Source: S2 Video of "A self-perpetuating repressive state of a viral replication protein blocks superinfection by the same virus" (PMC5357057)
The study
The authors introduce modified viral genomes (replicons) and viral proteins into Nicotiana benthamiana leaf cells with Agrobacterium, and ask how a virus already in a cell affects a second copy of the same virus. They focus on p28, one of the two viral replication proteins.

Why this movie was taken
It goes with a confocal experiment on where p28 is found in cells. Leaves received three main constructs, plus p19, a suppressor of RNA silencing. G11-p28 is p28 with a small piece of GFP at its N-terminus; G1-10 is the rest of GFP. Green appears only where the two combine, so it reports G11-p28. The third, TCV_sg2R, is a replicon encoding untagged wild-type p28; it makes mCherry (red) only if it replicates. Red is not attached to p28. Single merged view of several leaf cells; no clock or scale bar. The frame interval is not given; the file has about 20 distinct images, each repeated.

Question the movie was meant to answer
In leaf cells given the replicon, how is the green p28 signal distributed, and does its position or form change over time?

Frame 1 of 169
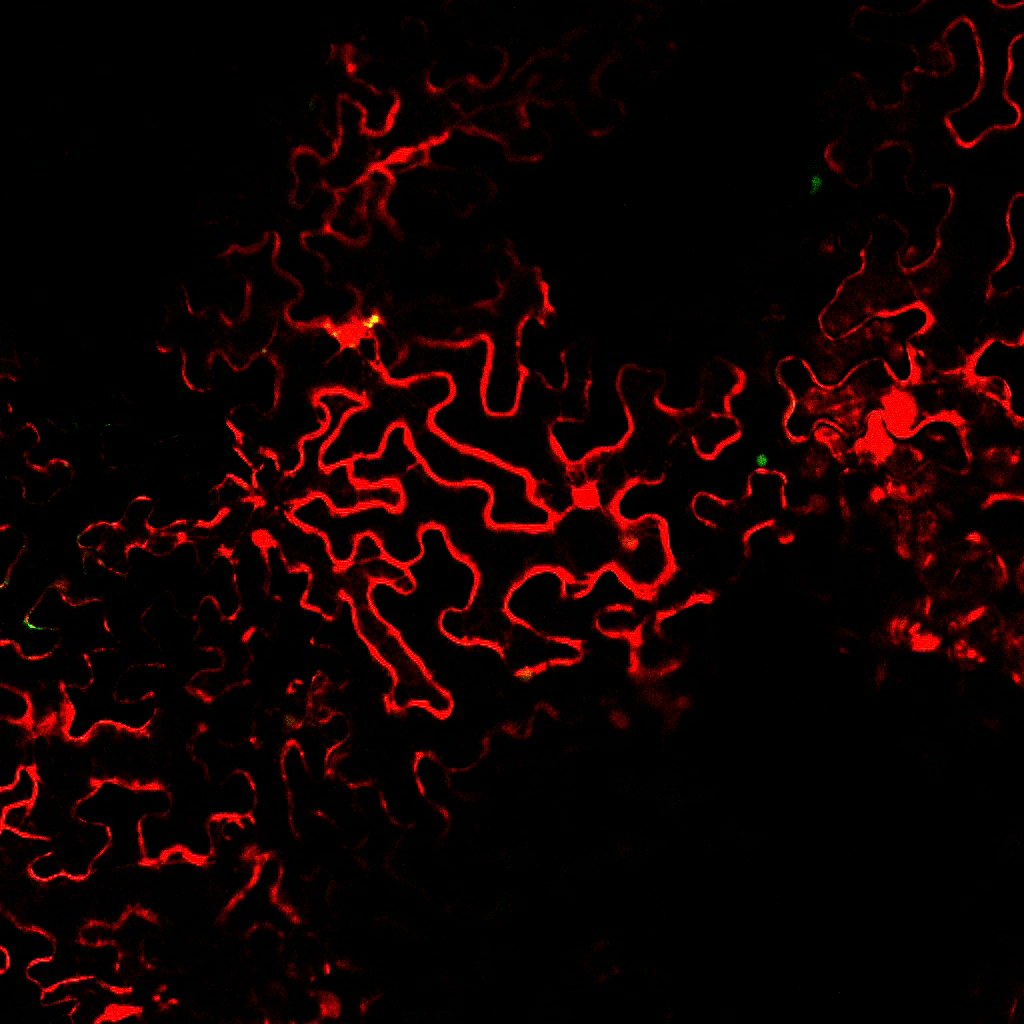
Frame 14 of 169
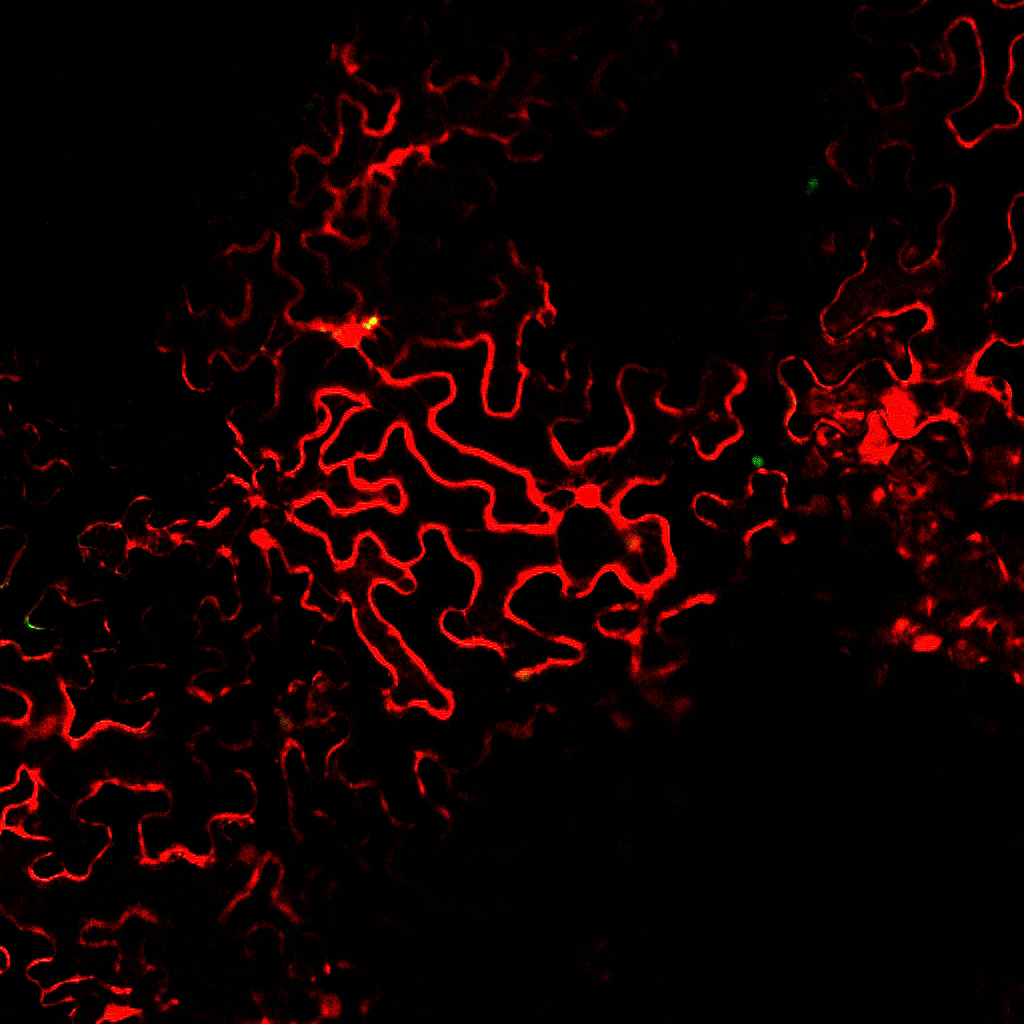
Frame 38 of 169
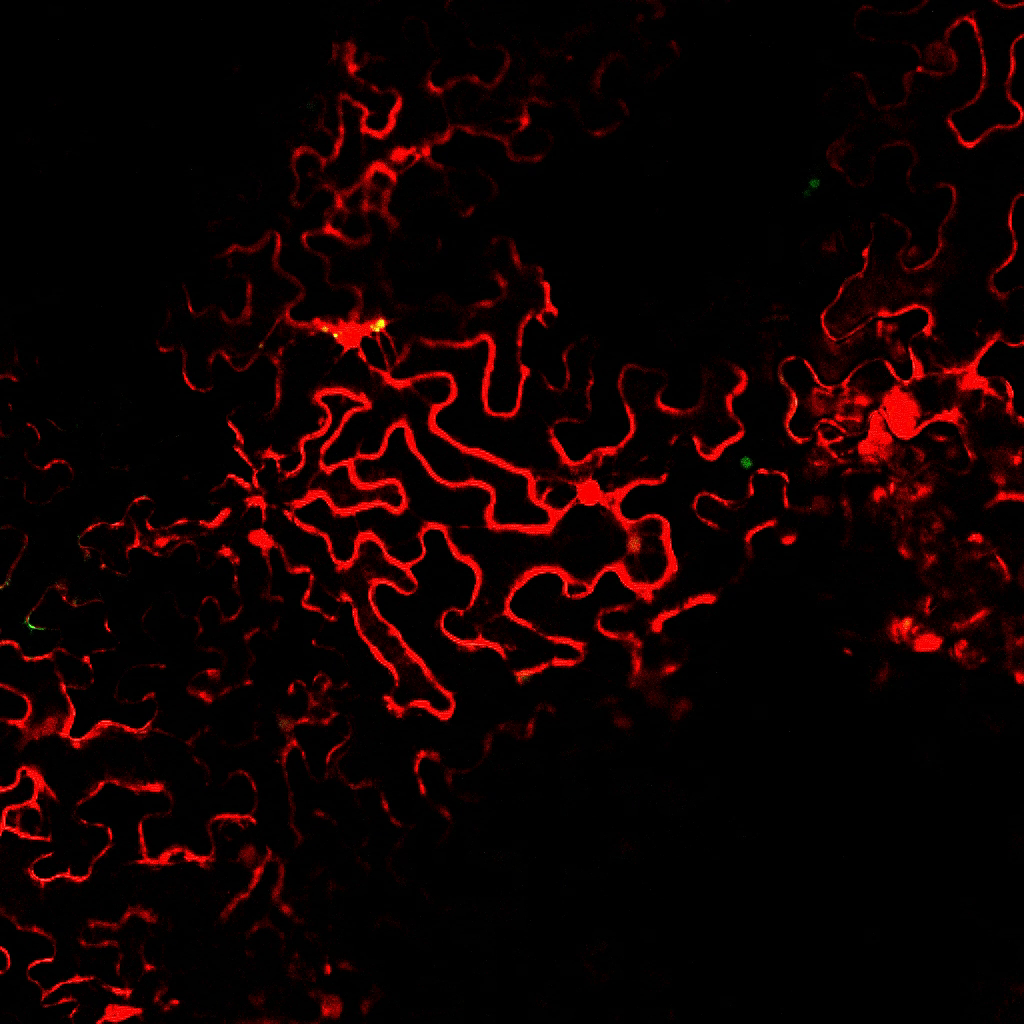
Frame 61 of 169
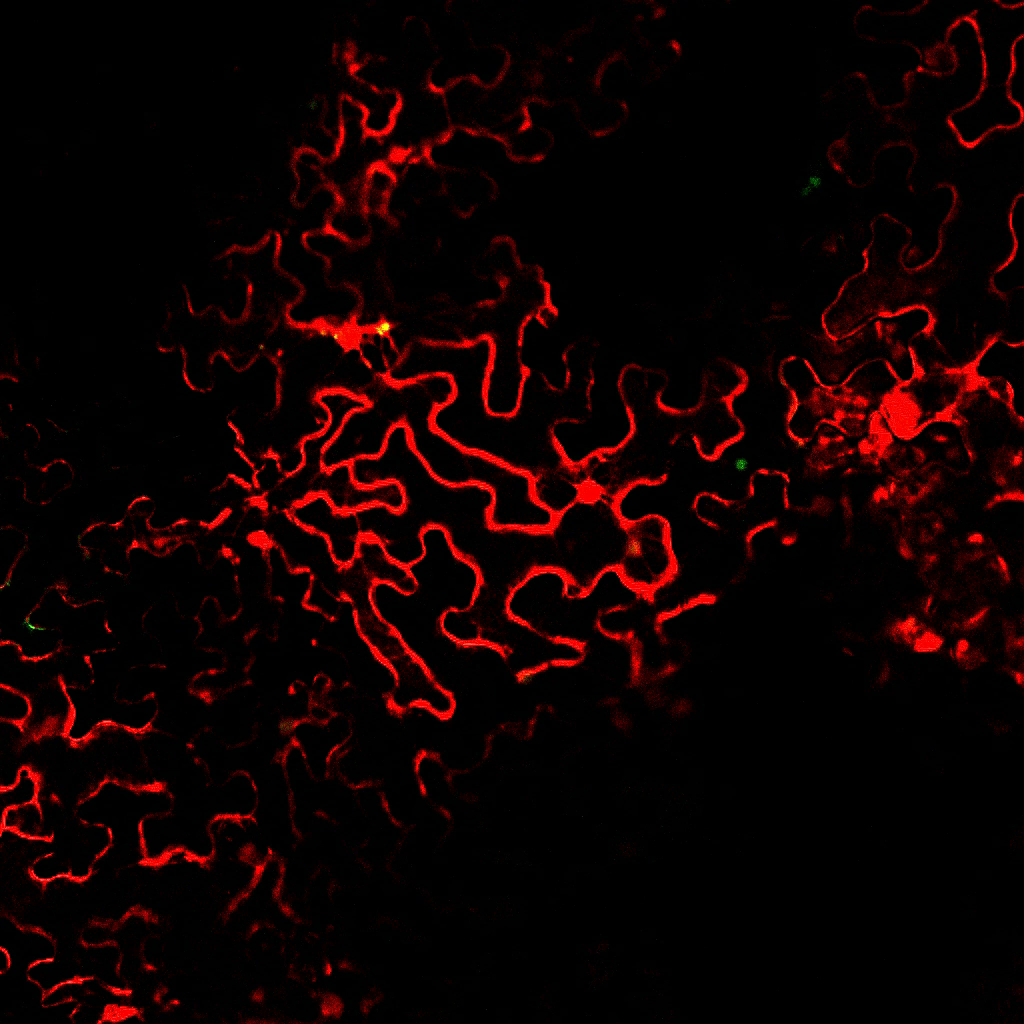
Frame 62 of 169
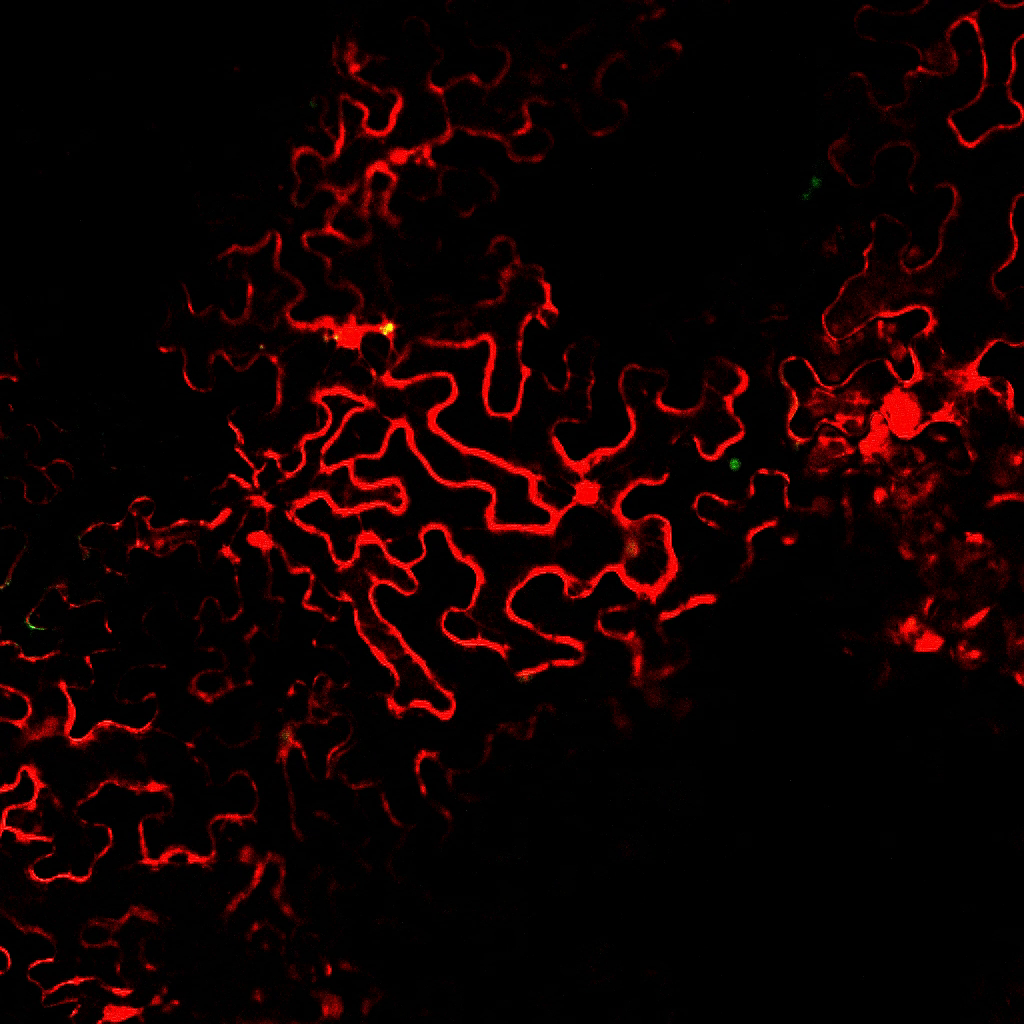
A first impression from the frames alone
The most mobile p28 body makes a hairpin trip: slow drift one way, then a faster return around the neighbouring lobe. The frames show the body starting close to the tip of a smaller replicating lobe and drifting slowly away from the neighbouring group until about frame 99. It then turns at the large lobe and returns toward that group along the lobe edge, covering at least as much distance in fewer frames and slowing at the end. The notes describe a change of course but not this near reversal. In plant cells generally, streaming lanes in opposite directions can lie close together. My inference is that the body switched lanes, or engaged a faster track, on reaching the cortex. Diffusion would not readily give long same-direction runs with one sharp reversal.

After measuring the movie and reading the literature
A viral protein clump turns back, moving faster
In one leaf cell, one clump of a plant-virus replication protein drifted slowly, turned sharply beside a neighbouring cell's lobe and came back about 2.4 times faster as seen in the flat image; it also changed brightness at the turn, so a shift in depth or a second clump cannot be ruled out, and the motion looks like ordinary plant-cell streaming.

In leaf cells carrying the TCV replicon, G11-p28 gathers into large round inclusions. The mechanism proposed by the first reader (lane switching, or a faster track at the cortex) cannot be tested here: the file has no clock, depth, actin marker or inhibitor. What can be tested is the path of one inclusion, and that holds up.

The movie has 15 distinct images. Over the first ten the inclusion drifts 46 px at about 6 px per step, meets the edge of a red lobe and turns by about 140 degrees over two steps. It then travels 70 px back at about 15 px per step, slowing to 6. The speed ratio is 2.3-2.4 at four thresholds. Drift is at most 4 px and successive images differ evenly. Both legs are straighter than isotropic random walks (0 of 20,000). The speed difference is moderate evidence: p = 0.036 when the split is chosen afterwards.

Several measurements go against a simple reading. The inclusion brightens as it turns, from about 10,000 to 44,000 integrated units, then settles near 24,000 with a smoother core. It is then elongated and leaves a sliver on the lobe edge. A change of focus, contact with a smaller inclusion, or replacement by a brighter one could contribute. I favour one body because exactly one is present in images 0-12, but leave about one chance in five for two. Motion in depth on the outward leg could also account for part of the speed difference.

Under one automatic rule, 3 of 15 tracks in three movies turn back: 1 of 4 here, 2 of 4 in S3 and 0 of 7 in S1. Return speeds relative to the outward leg are 2.1, 1.41 and 0.26. So turning back is not unique to this body, whereas a clearly faster return is seen in 1 of 3. That speaks against a special faster track reached at the cell edge, and fits irregular streaming.

The source paper reports that these inclusions are highly mobile and cross a cell in under ten minutes, citing this movie; Figs 3, 5 and 7 contain no tracks or cytoskeletal tests beyond start and end points. The nearest known result is that inert reovirus protein inclusions are carried by streaming in this same plant; mitochondria in root hairs also turn round on actin. What is left as new is one described turn-back of a p28 inclusion. Directed movement of this inclusion is supported; its cause is inferred.

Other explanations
(1) Two bodies, a dim one leaving focus and a bright one entering: about 20%. For: green doubles then quadruples, texture and size change, the red/green ratio at unsaturated pixels falls from 0.18-0.25 to 0.16 (within reach of compression noise), other green pieces appear at images 13-14. Against: one body at each of images 0-12, continuous path.
(2) Merging with, then shedding, a smaller body at the lobe edge: about 35% as an event added to the main account. For: elongation at image 12, sliver left behind, green 44k then pieces of 25k, 7k and 4k. Against: no separate second body is seen before image 13.
(3) The reversal is real but the faster return is projection (z motion on leg 1): about 20%. For: leg 1 is dim and speckled. Not testable without z.
(4) Isotropic diffusion: rejected by straightness (0 of 20,000). This does not separate motor pulling from streaming.
(5) Drift, stage motion or uneven timing: less than 3%; irregular time stamps cannot be formally excluded.
(6) The body may be in the red cell, not the gap, during the return: red inside it is 124 against 38 at the same place in other frames (image 10). Bleed-through, saturation and overlap in depth leave this undecided.

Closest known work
Nearest: PMC4591342 (opened, passages). Inert reovirus muNS inclusion bodies in N. benthamiana move with cytoplasmic streaming without binding myosin; passive cargo moves when it enters a stream and is otherwise nearly immotile. Same: protein inclusions in the same plant with changing speed. Differs: smaller bodies (0.4-2.1 um), a different protein, mean velocities and no single-body hairpin in the passages read. Left as new: one described turn-back of a p28 inclusion, with no new mechanism.
PMC3953408 (opened, passages): in Arabidopsis root hairs mitochondria turn round on circular actin bundles (19 in 16 s) or reverse on straight cables (11). Same: turn-back of a moving body. Differs: organelle, cell type, actin imaged.
PMC5670102 (opened, passages): review citing Harries 2009; CaMV P6-GFP foci move along actin and stop with latrunculin B, large ones are relatively non-motile. Differs: another virus, and here a large body moves.
PMC13680970 (opened, passages): runs and pauses of organelles in N. benthamiana epidermis.
PMC5788904 (opened, passages): same group's exclusion model; foci, no motion analysis in the passages read.
PMC3568708 (opened, passages): review of TMV complex movement with microfilaments; no p28.

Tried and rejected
Drift or stage motion. Uneven frame gaps, judged by image difference. Isotropic random walk. A second body visible at the hand-over: none in images 0-12 at a low threshold, while the same test finds the pieces at images 13-14. A field-wide speed-up: another body does not share it. Threshold dependence of the speed ratio: 2.28-2.41. A general rule of slow-out, fast-back: came out against, clear in 1 of 3 turn-backs. My earlier statement that S3 and S1 contain no comparable hairpin was too narrow: S3 has two turn-backs under the common rule. Deciding which cell holds the body from its red signal: inconclusive.

